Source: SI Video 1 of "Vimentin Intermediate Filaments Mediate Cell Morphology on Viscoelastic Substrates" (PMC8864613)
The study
The authors culture wild-type and vimentin-null mouse embryonic fibroblasts on soft polyacrylamide hydrogels that are either purely elastic or viscoelastic, and ask whether the intermediate filament protein vimentin affects how cells respond to the substrate.

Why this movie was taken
It is one of two time-lapse movies of cells on the viscoelastic gel, one per genotype. By the file order and the supplementary list this one is wild-type (vim +/+); no label in the frames confirms the genotype. The gel (storage modulus 5 kPa, loss modulus 500 Pa) contains trapped linear polyacrylamide chains; collagen I is attached by NHS chemistry to the elastic, cross-linked network only. Imaging is bright field, with no fluorescent marker, so grey levels report no specific molecule. The paper's live bright-field imaging used a 10× objective at 37 °C and 5% CO2. Single panel; printed scale bar 50 µm. The first frame is much paler than the last. Frame interval, total duration and time since plating are not given.

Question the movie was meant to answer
How do the shape, edges, position and attachment of these cells behave over time on a viscoelastic gel?

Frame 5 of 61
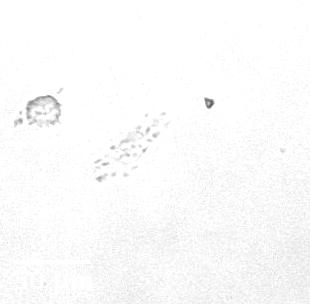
These fibroblasts attach by binding gel-coupled collagen I through integrins, while actin polymerization pushes their edges outward and actomyosin pulls on the adhesions. Vimentin filaments, presumably present here if the cells are wild-type, form a dense mesh around the nucleus and, in other work, stiffen and resist breakage under large strain (PMC11285968). On this gel the collagen ligand sits on the elastic network, but the trapped linear chains dissipate part of the work of each pull. The experiment asks whether cells can hold their shape, edges and grip on such a substrate, and whether vimentin matters for that.

Over the opening frames, two neighbouring cells go different ways. One begins lozenge-shaped, with a short process at each of two opposite corners, then becomes compact and roundish as it shifts about 8 µm away from its neighbour. Its dense rim is now smooth on one side and ragged on the other, where small protrusions or retraction remnants may lie, so it has probably given up a weak early hold. Its neighbour appears as an elongated field of short patches that lengthens from roughly 55 to 70 µm, mostly at the end nearer the round cell, which suggests a flat, polarizing cell. The patches could be adhesions, edge folds or granules, and bright field cannot decide. The near-saturated background hides thin lamellae, so neither outline is complete. The small, dense angular body nearby stays put and may be debris or a rounded cell fragment.

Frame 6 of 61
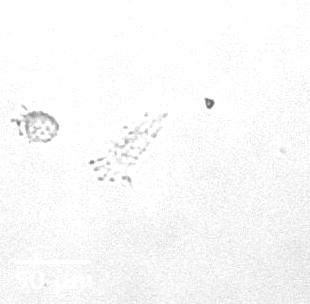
The compact cell is shifting its body across the gel, by about half its diameter (roughly 10 µm) toward the side that was ragged, while the dense angular body and a faint speck stay put, so this is not stage drift. Its rim is now more evenly closed. That direction makes a protrusive front on the ragged side more likely than retraction remnants, with actomyosin probably pulling the thick cell body forward. The patches beside it change shape but stay nearly in place as the body moves past. They may mark the anchored edge of a lamella too thin to see, making the round profile only the thick centre of a wider cell. A loosely attached, rolling cell remains possible.

The elongated neighbour keeps its axis and its narrow far end, while the end nearer the round cell fans out by several micrometres into diverging streaks with dense tips. This suggests a broad protrusion ending in ruffles or attachment points, so the cell seems to remodel its edge while holding its grip.

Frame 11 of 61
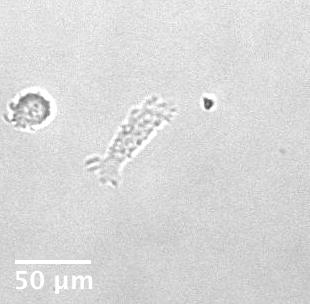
The elongated fibroblast is cycling its edges while staying stretched between two ends. Its fan near the round cell first seems to pull back to the granular body, then a thin new protrusion grows and forks, its dense tips changing place from frame to frame. The opposite end, once narrow, broadens into a ruffled edge several micrometres further out. Actin polymerization probably drives both fronts, with short-lived adhesions failing and reforming. Smooth, concave flanks at the forked neck suggest tension between held points. With two competing fronts, the cell lengthens without clear net travel. The darker background now exposes its outline, so most interior patches look like granules rather than adhesions.

The round cell jumps back about 12 µm in one step, nearly undoing its earlier shift, then drifts only a few micrometres, keeping small knobs or spikes on its rim. Going out and back like this fits a loosely held body swinging on a small contact better than a cell led by a protrusive front, so my earlier front-led reading weakens. No broad lamella is visible around it, so a thick, weakly spread cell is now likelier, though its halo could hide a thin edge.

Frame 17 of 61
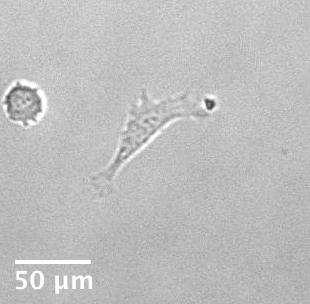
The elongated fibroblast is becoming lopsided, with one end advancing steadily while the other mainly holds on. Its far end gathers from several small ruffles into one broad arm that grows roughly 20 µm and meets the dense body. That body keeps its spacing from the faint speck, so the cell has touched it without visibly dragging it. A second, spiky corner stays beside the arm. Smooth concave edges between these points suggest actomyosin tension spanning separate adhesions.

The end near the round cell loses its fork, narrows to a thin neck with a dense tip, then opens a faint fan a few micrometres further out. Because it thins without letting go, its adhesions probably bear the stretch. The granular body has barely moved, so this is still elongation rather than migration, though the fronts now look less evenly matched.

The round cell drifts about 6 µm with some back-and-forth. Its one-sided knobs subside, then short ones ring the rim: blebs or stubby spikes, with no visible spreading.

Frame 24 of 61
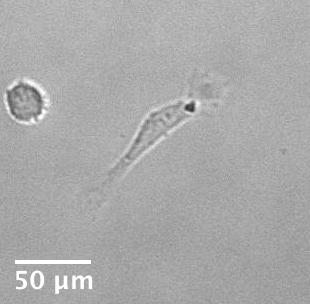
The elongated fibroblast is now pulling on what it touched: the dense body moves about 13 µm toward the cell centre, mostly within two frames and together with the withdrawing arm, then stops where the thick body meets the thin front, while the faint speck stays put. This suggests loosely held debris gripped by membrane receptors and carried back by arm retraction, retrograde actin flow or actomyosin contraction.

As the transport ends, the cell spreads a broad, thin lamella that reaches about 25 µm past the body, probably by actin polymerization. The spiky side corner withdraws into a smooth edge, so protrusion and tension become concentrated along one axis. The granular body narrows and shifts modestly toward this front. Yet the opposite fan also advances about 10 µm and its neck lengthens, so the cell stretches between both ends rather than releasing a rear.

The round cell makes no net progress; its knobs appear and vanish between frames, favouring blebs over stable spikes.

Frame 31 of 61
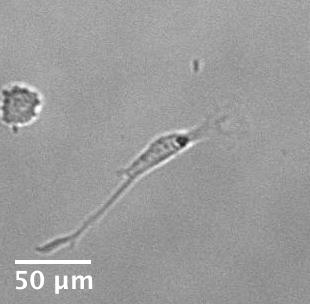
The elongated fibroblast is pulling itself straight and, in doing so, clearly moves its body for the first time and breaks one of its own arms. The broad lamella collapses into ruffles, then two arms; one becomes a straight, taut process. The granular body, carrying the dense body with it, moves about 20 µm away from that arm while the strand is still continuous, so the strand thins and then snaps. Its tip stays close to where it was anchored and shortens to about 8 µm, so the membrane tether failed before the adhesions did, probably under actomyosin pull. Because the movement comes before the break, it looks more like the cause of the failure than its result.

The body ends up almost on the line between the two remaining holds, as expected if tension runs between them. The surviving arm keeps its distant foothold and a faint fan, while the opposite fan, as the strand fails, becomes a long, thin process that advances about 40 µm and ends in a thick, bent tip. The expected concentration of protrusion at the old front did not last.

The round cell, now partly out of view, stays unspread; its changing knobs become more numerous, consistent with blebbing.

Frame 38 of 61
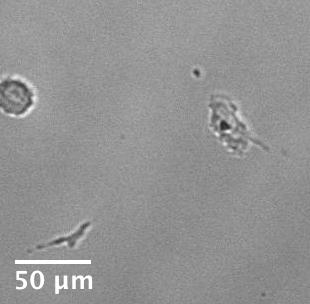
The elongated fibroblast now breaks its own tail and turns its stretched state into real displacement. The long process thins while the body slides about 12 µm toward the surviving foothold, so what had just grown out now serves as a tail. Between one frame and the next the process breaks, leaving a three-armed fragment roughly 45 µm long stuck in place. In that step the body's rear recoils nearly 50 µm, whereas the dense body on it shifts only about 14 µm, so the cell shortens more than it travels. Adhesions to the elastic network again outlast the strand, probably under actomyosin tension.

Freed from this anchor, the cell briefly spreads a wide, thin lamella, then draws it in, becoming compact and ruffled with one thin spike. Its long axis is now nearly perpendicular to the old one, suggesting polarity is being reset.

The earlier fragment rounds up and slides about 5 µm toward the cell, starting as the tail breaks; an unseen strand may still join them, or its own adhesions may be loosening. The round cell, partly out of view, drifts about 6 µm and its visible rim smooths, fitting reversible blebs.

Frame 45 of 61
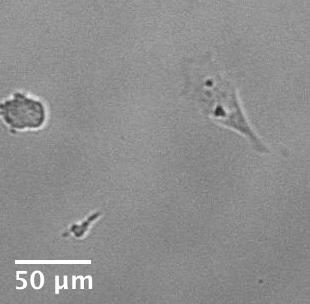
The elongated fibroblast is rebuilding a front–rear axis, with its new front at the fragment it left behind earlier. That fragment stays about 10 µm off, then within one frame shifts roughly 10 µm onto the cell's edge. An unseen thin protrusion or leftover strand probably reeled it in, so its own adhesions had weakened by then. A broad, faint lamella next spreads about 20 µm past it, repeating the earlier capture-then-spread sequence. The ruffled body flattens and its dense cargo moves forward steadily, about 10 µm in all. The former spike becomes a straight-sided, tapered tail with its tip nearly fixed, suggesting actomyosin tension against a retained rear adhesion.

The three-armed fragment was not permanently stuck: its long arm collapses, its length falls from about 45 to 30 µm, and its opposite tip shifts about 9 µm. It probably keeps some contractility or elastic tension.

The round cell drifts about 12 µm, alternating round, pointed and lobed outlines, as expected for large blebs with weak adhesion.

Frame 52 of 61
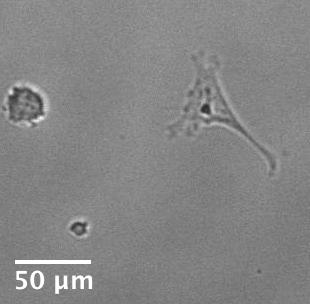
The elongated fibroblast has stopped behaving like a cell with one front: it again pulls against itself between competing ends. Its body, marked by the dense cargo, first moves about 10 µm toward the broad lamella, then stalls and slips back about 4 µm as that sheet breaks into separate ruffled arms. By the end, two arms diverge, with small dense tips and thin spikes between them. Actin polymerization probably continues only near surviving adhesions. The captured fragment slips back about 7 µm toward the cargo and blends into the ruffled region, consistent with rearward actin flow. Meanwhile the end that had held still as a tail grows, its tip flaring, bending and advancing about 15 µm, so it is now protruding rather than only anchoring. Smooth concave edges still suggest tension between the ends.

The three-armed fragment draws in its arms, from about 30 to 11 µm, mostly in the first few frames and around a nearly stationary centre. Its outer adhesions have probably released, letting residual contractility or membrane tension round it up.

The round cell wanders and returns, its rim knobby again, without spreading.

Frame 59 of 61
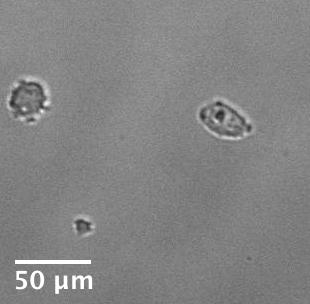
The elongated fibroblast gives up its stretched shape and contracts into a compact oval, losing grip at both ends one after the other. Its diverging arms collapse first, within about two frames. The opposite process then forks, shortens and is drawn in, so cell length falls from about 95 to 35 µm. No new fragment stays behind, so adhesions this time probably released or were dismantled before the membrane broke; the earlier pattern of adhesions outlasting the strand is therefore not a rule. The dense cargo shifts only about 10 µm, toward the process that held longer, so this is mostly shortening rather than migration. The bright, smooth rim suggests a thicker cell. Actomyosin contraction against weakened adhesions is likely, but early division or damage cannot be excluded, nor can gel dissipation be shown as the cause.

The round cell wanders about 8 µm away, then jumps back about 10 µm in one step, still knobby and unspread. The old fragment changes from rounded to angular, staying almost in place.

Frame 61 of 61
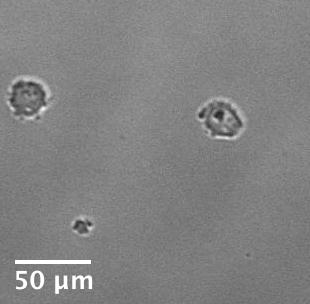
The formerly elongated fibroblast completes its collapse into a nearly round, weakly spread cell, much like its neighbour. Its last small foothold, at the end farther from the round cell, hardly moves at first and is then drawn in within one frame. Length falls from about 35 to 29 µm while the cell widens from about 18 to 23 µm, and the dense cargo stays put. One end has therefore retracted without moving the body, again leaving no visible fragment. Cortical actomyosin probably rounds the cell up once adhesion fails. The rim is no longer smooth: a dense knob stands out at the end facing the round cell, perhaps a bleb or a leftover attachment. No division furrow appears, but the movie ends too soon to exclude division, damage or respreading.

The round cell stays in place, its knobs clustering to one side and then redistributing, as blebs would. The old fragment becomes lobed without moving. Without the other genotype or an elastic gel here, this lost grip cannot be assigned to vimentin or to gel dissipation.

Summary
Fibroblasts grip gel-coupled collagen through integrins, extend edges by actin polymerization and pull with actomyosin; the trapped chains dissipate part of that work. On gels of this design with collagen only on the network, 3T3 fibroblasts spread less, pull less, lack stress fibres and move faster than on elastic gels (PMC7334032). Times are frame numbers, because the interval is unknown. One cell lengthened and cycled protrusions at both ends (frames 1–17). It captured a dense body, drew it inward and spread a lamella past it (17–24). The body then pulled away from one arm, which thinned and snapped, leaving a small fragment, while the cell stretched to about 150 µm (24–31). The opposite process broke next, leaving a three-armed fragment; the rear recoiled and the axis turned (31–38). The cell recaptured its first fragment and spread again (38–45), formed competing ends (45–52), then withdrew both without leaving a visible fragment and rounded up to about 29 µm (52–61). Its body ended roughly 50 µm from its frame-17 position. The neighbour rounded up in the first frames, then stayed round and probably blebbing, wandering with little net progress after an early out-and-back shift. Vimentin's mechanical contribution is known from other work and is not visible here.

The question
Partly answered. One cell repeatedly extends, stretches, breaks and finally rounds up; the other never visibly spreads. The first cell's edges are unstable and its direction keeps changing (frames 11, 17, 31, 45, 52). Its body moves most between frames 24 and 38: about 20 µm while the first arm is still thinning, and about 14 µm in the single step when the tail breaks, so both pulling against a hold and sudden release move it. Attachment is local and temporary: fragments stay behind when processes snap (31, 38), the first then creeps toward the cell before recapture, and both ends later withdraw without visible fragments (52–61). Adhesions and forces are inferred, since bright field shows neither, and the pale early frames hide thin edges. In the companion movie, presumably the other genotype, a single cell rounds up, respreads and ends elongated, so rounding on these gels is not a reliable mark of either genotype. One or two cells per movie and unlabelled genotypes cannot show what is typical, nor whether vimentin or gel dissipation causes this behaviour.

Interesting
1. Severed fragments keep changing shape. The three-armed fragment shrank from about 45 to 11 µm (frames 38–52), mostly by frame 49, then became lobed. The shrinkage is clear; retained actomyosin contractility is plausible, but elastic recoil or membrane tension could also explain it. Inhibit myosin after laser severing and image actin.

2. Capture preceded spreading twice: a lamella extended past the dense body (17–24) and past the recaptured fragment (38–45). Contact might promote local protrusion, or an already active front might simply collect objects. The sequence is clear, but causation is uncertain with two cases. Place coated and inert beads at quiet and active edges while imaging Rac activity.

3. Detachment changed from strand breakage to withdrawal without visible remnants (26–34 versus 52–61). Adhesions may have weakened or been dismantled, or the cell may have been entering division or dying. The companion movie's cell also draws in a long tail whole and recovers from complete rounding without dividing, so this rounding too might be reversible. The contrast is clear, its cause unknown. Combine paxillin imaging, traction microscopy, DNA and viability dyes, and longer recording on elastic and viscoelastic gels with both genotypes.

